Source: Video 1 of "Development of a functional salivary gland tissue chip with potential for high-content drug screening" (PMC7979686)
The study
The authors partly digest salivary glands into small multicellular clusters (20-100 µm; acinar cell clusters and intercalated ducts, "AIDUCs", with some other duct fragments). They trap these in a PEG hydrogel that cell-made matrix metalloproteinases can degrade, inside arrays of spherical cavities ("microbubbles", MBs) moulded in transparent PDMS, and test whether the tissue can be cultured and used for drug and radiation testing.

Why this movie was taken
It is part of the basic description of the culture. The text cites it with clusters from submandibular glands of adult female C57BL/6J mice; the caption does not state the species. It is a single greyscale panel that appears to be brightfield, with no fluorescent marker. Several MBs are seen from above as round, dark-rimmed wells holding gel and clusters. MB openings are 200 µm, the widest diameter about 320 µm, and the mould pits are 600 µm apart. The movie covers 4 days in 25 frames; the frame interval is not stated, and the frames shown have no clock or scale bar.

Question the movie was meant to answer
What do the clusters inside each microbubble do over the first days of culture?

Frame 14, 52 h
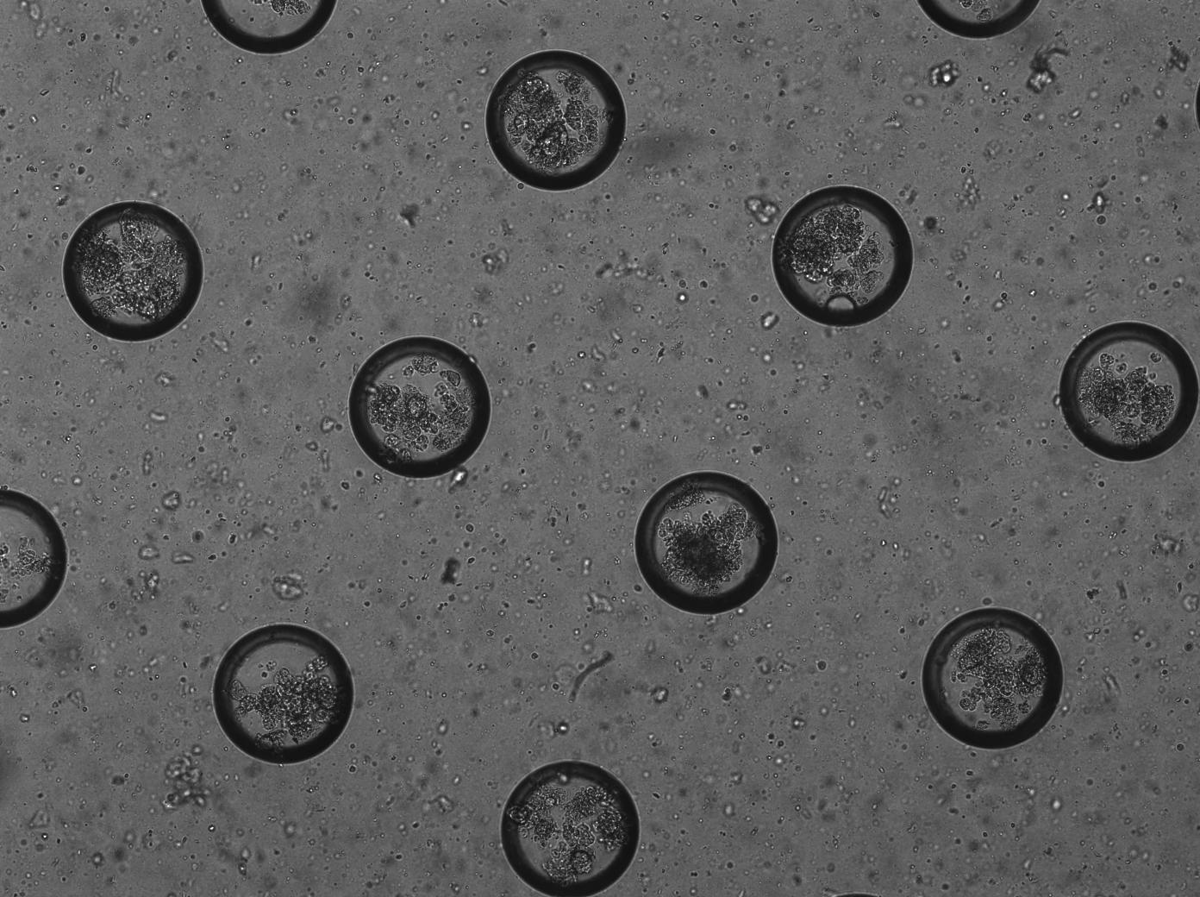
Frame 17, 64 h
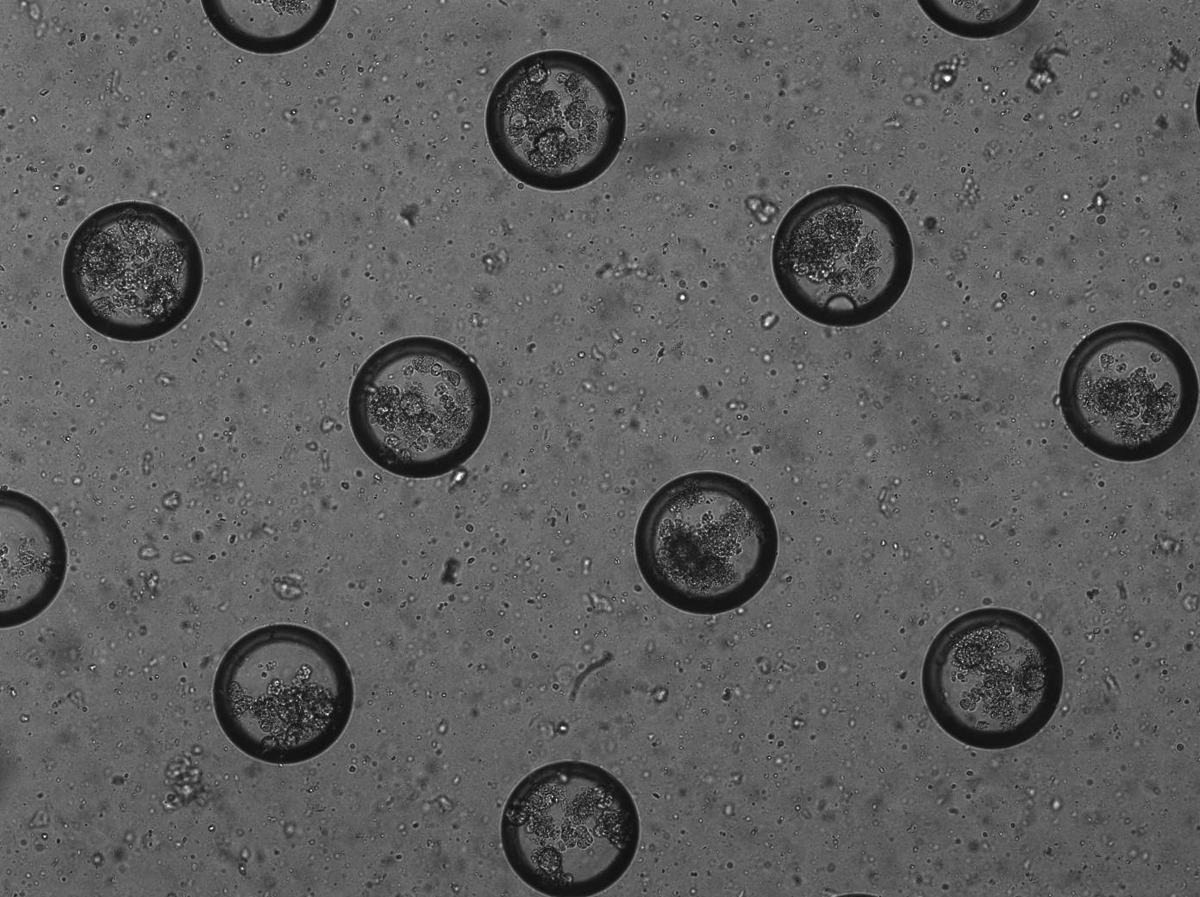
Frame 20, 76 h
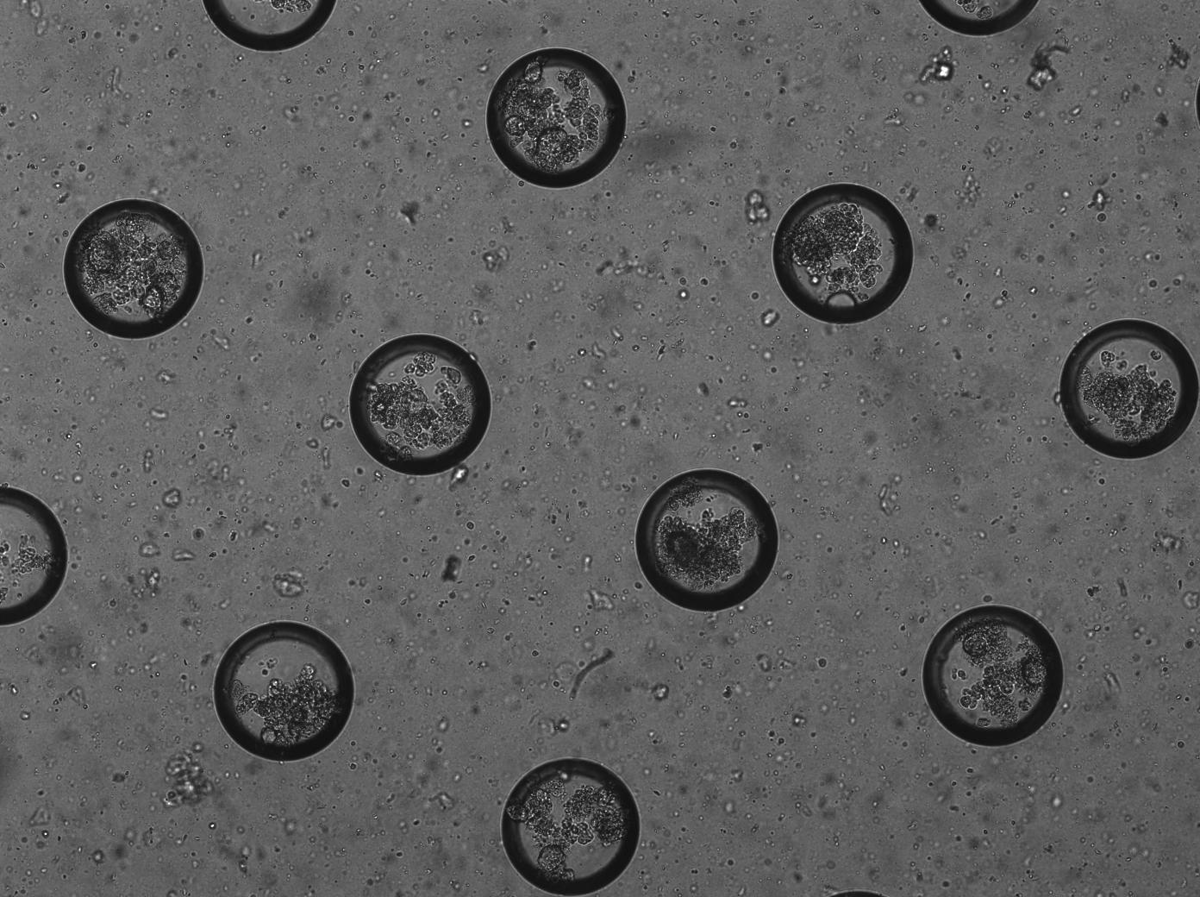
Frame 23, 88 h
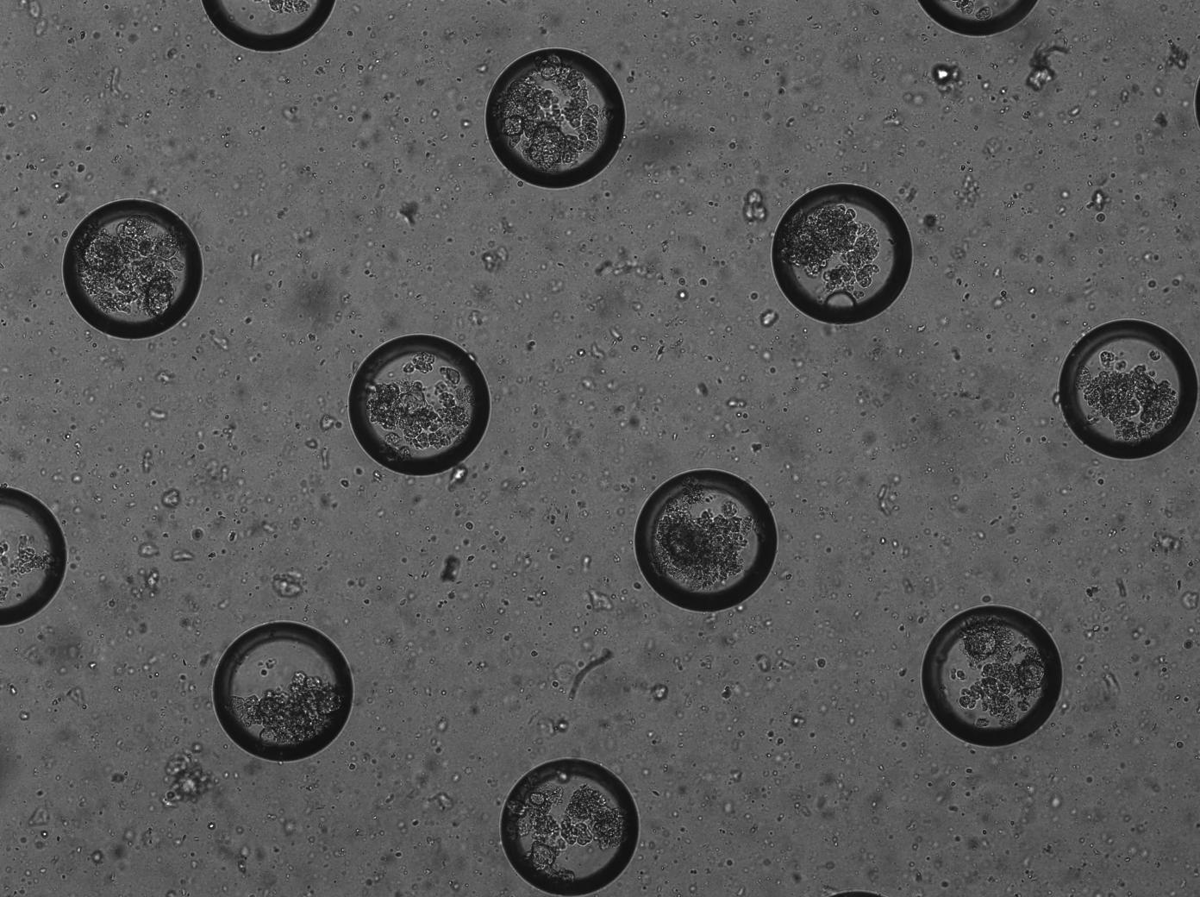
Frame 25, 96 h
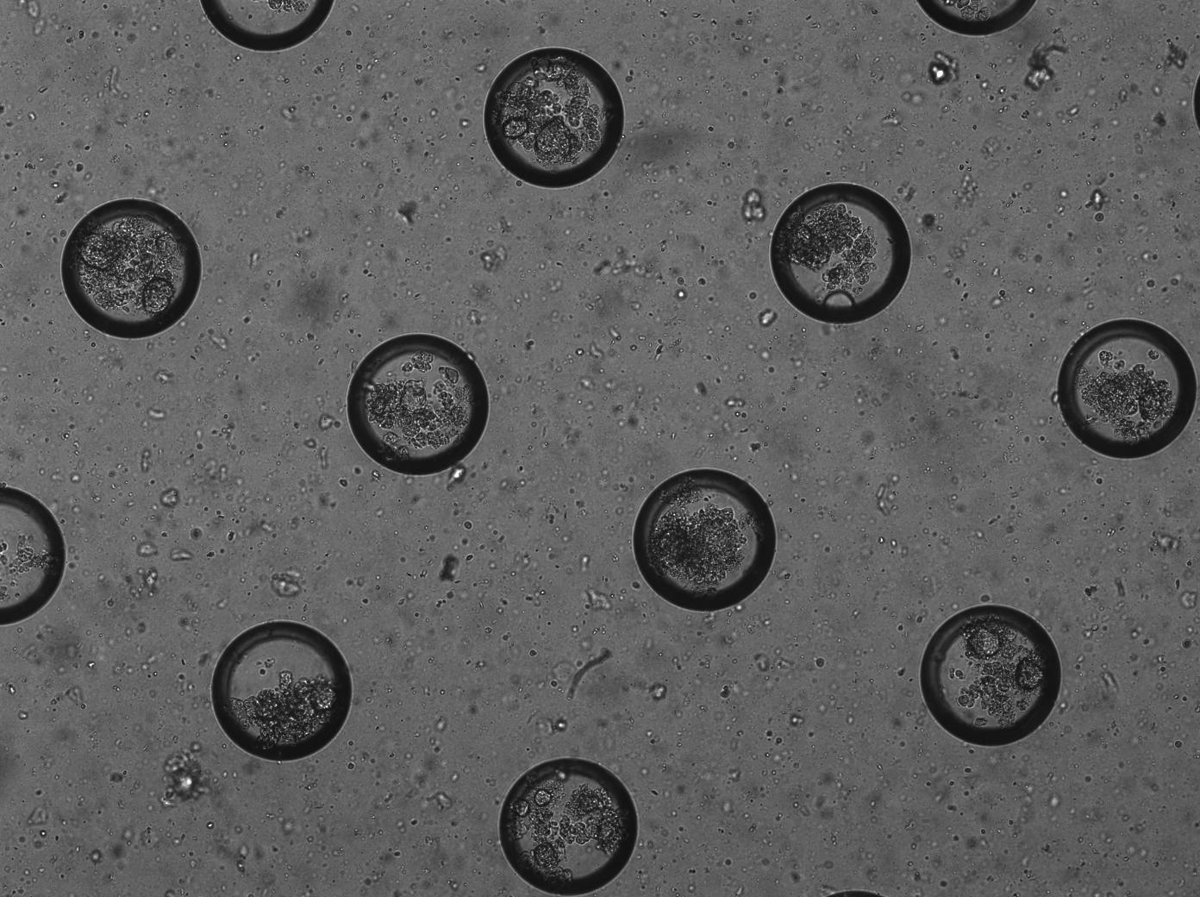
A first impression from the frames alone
Ring-outlined bodies arise in several cavities around the third day, but only from a minority of clusters. Seen: after more than a day of little change, smooth rings become distinct in several separate cavities within about 48-60 h, next to clusters that stay grape-like under the same gel, medium and optics. In the lower-right cavity a ring appears where a compact dark cluster had been visible since about 16-24 h, suggesting conversion in place. Inference: the rings may mark a different starting cell type (duct fragments or progenitor-rich pieces) or a shared lag for repolarisation, so the culture may split into two tissue fates. The shared small focus change at 44-48 h could make the onset look more synchronous than it is.

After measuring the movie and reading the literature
Some gland clusters round up, others stay lumpy
In a four-day movie of mouse salivary-gland fragments in gel-filled wells, 8 followed clumps in 5 of 9 wells became smooth, dark-rimmed balls, mostly between 48 and 68 hours, beside clumps that stayed lumpy; the paper already shows such balls in still pictures, and what sets them apart is untested.

First, what is missing or came out against the finding. No unseeded measurement shows rings increasing across the movie: a count over all nine fully visible wells was flat, and a selection-matched comparison found no excess of late rings (late-chosen 1.64, early-chosen 2.08, p=0.88). The filter also scores lobed tissue, so these tests are weak, but they prevent any claim about how many clusters convert. Cell type, lumen and permanence cannot be tested without labels, z-stacks or later frames.

What is seen is narrower. After registration, I followed eight bodies in five of nine wells: top, left, lower-right, centre and bottom. Each gains a smooth dark outline while lobed clusters beside it keep their shape to 96 h. Four of the eight do so where compact tissue already lay. Their local ring score rises more than that of eighteen lobed positions (p=0.002), although four controls also rise and the bodies were chosen from late frames. Between two frames with matched focus, six of eight rise, one is flat and one falls after moving. Bulk focus is thus not the cause, though single bodies may shift in depth.

Onset is staggered: mostly 48-68 h, with two bodies showing partial rims by about 32 h or earlier. The shared third-day onset is therefore only partly right, and 'a minority' is an impression. Two rings in the left well may fuse.

The likeliest account is salisphere-like rounding of some clusters. Which ones is open. The paper says duct pieces were probably seeded, which allows a ductal origin. But its day-7 bodies stain widely for NKCC1, with K7 only at the edge, which argues against purely ductal spheres. Acinar genes fall and duct keratins rise by day 4, though outgrowth may explain the latter.

The source paper already shows the core: a smooth sphere among lobed clusters at days 4 and 7 (Fig. 1g,h) and similar mixed wells in Supplementary Fig. 7b. It gives no timing or fraction in the parts I read. The nearest other paper, PMC2329592, found that clumps of the same gland form spheres in 2-3 days in suspension while acinar cells vanish. Starting cell type sets solid or cystic form in human organoids (PMC9174290). Other movies are day 7 and cannot test onset; ring-shaped bodies appear in two of four.

What remains new is a modest in-gel, per-body timing from a single movie. The two-fate idea is a reasonable hypothesis, not a result.

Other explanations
1) Focus/depth change reveals existing spheres. For: small focus step at f12-13 and early partial rims in 2 of 8. Against: f9 and f22 match in focus yet 6 of 8 bodies differ. Bulk focus cannot exclude single bodies moving in depth. Whole story 0.12; contributor to apparent synchrony 0.4.

2) Aggregation/fusion. For: two ringed bodies in the left well at f16-20 look like one by f24-25 (4 h sampling); the paper speaks of aggregation. Against: 4 of 8 arise in place without visible fusion. Contributor 0.4; main cause 0.15.

3) Acinar clusters themselves convert or repolarise, at different times. For: Mist1, Aqp5, Nkcc1 collapse and K7, K5 rise by day 4 (Fig. 2); day-7 bodies are largely NKCC1-positive with K7 only at the edge (Supplementary Fig. 5), which speaks against a purely ductal sphere. Against: selective acinar loss in suspension (PMC2329592). 0.4; not separable here. The qPCR duct rise may come from outgrowth, as the authors note.

4) Gas bubble or PDMS defect. Upper-right lens is static from f1; ring bodies are textured and appear later. 0.03.

5) Swelling or blebs of dying tissue: possible for clear vesicles (lower-left f22). 0.07.

6) Selection of chance dark arcs in textured tissue. For: the unseeded tests and 4 of 18 rising controls. Against: rings persist for many frames in the lower-right and left wells. 0.08 overall, higher for top B and bottom J by score alone.

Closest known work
Nearest: PMC2329592 (Lombaert 2008, opened by passages): mouse submandibular clumps in floating culture form spheres in 2-3 days; PAS+ acinar cells vanish within about 2 days; spheres CK7/CK14-positive; growth by proliferation, not aggregation. Same gland, clumps and timing. Different: no gel or wells, no per-cluster time-lapse.

PMC7979686 (source, opened): same system; stills of spheres among lobed clusters; no timing or fraction.

PMC9174290 (opened by passages): human salivary organoids from sorted basal cells are solid, from luminal cells cystic; organoids followed in time-lapse. Same idea, different start (single cells, growth medium).

PMC9222211 (opened by passages): same chip; EGFR inhibitor gives smaller spheres, ROCK inhibitor loses sphere structure at day 7; no onset timing in what I read.

Not opened: PMC4709230, PMC6411888, PMC5873995.

Left as new: only the in-gel, per-body view that rounding is staggered over about 32-68 h and that neighbours stay lobed to 96 h.

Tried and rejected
Contrast-normalised whole-well filter: dominated by defocus and small lobes. Unseeded ring count and selection-matched early/late test: both came out against a movie-wide rise; the filter scores lobed tissue equally and also misses visible rings, so it is weak evidence either way. Automatic radius: too noisy to claim growth. 'Third day' synchrony and 'only a minority': not supported by a count. Lineage label, z-stack and later time points cannot be run here. Gas bubbles rejected.

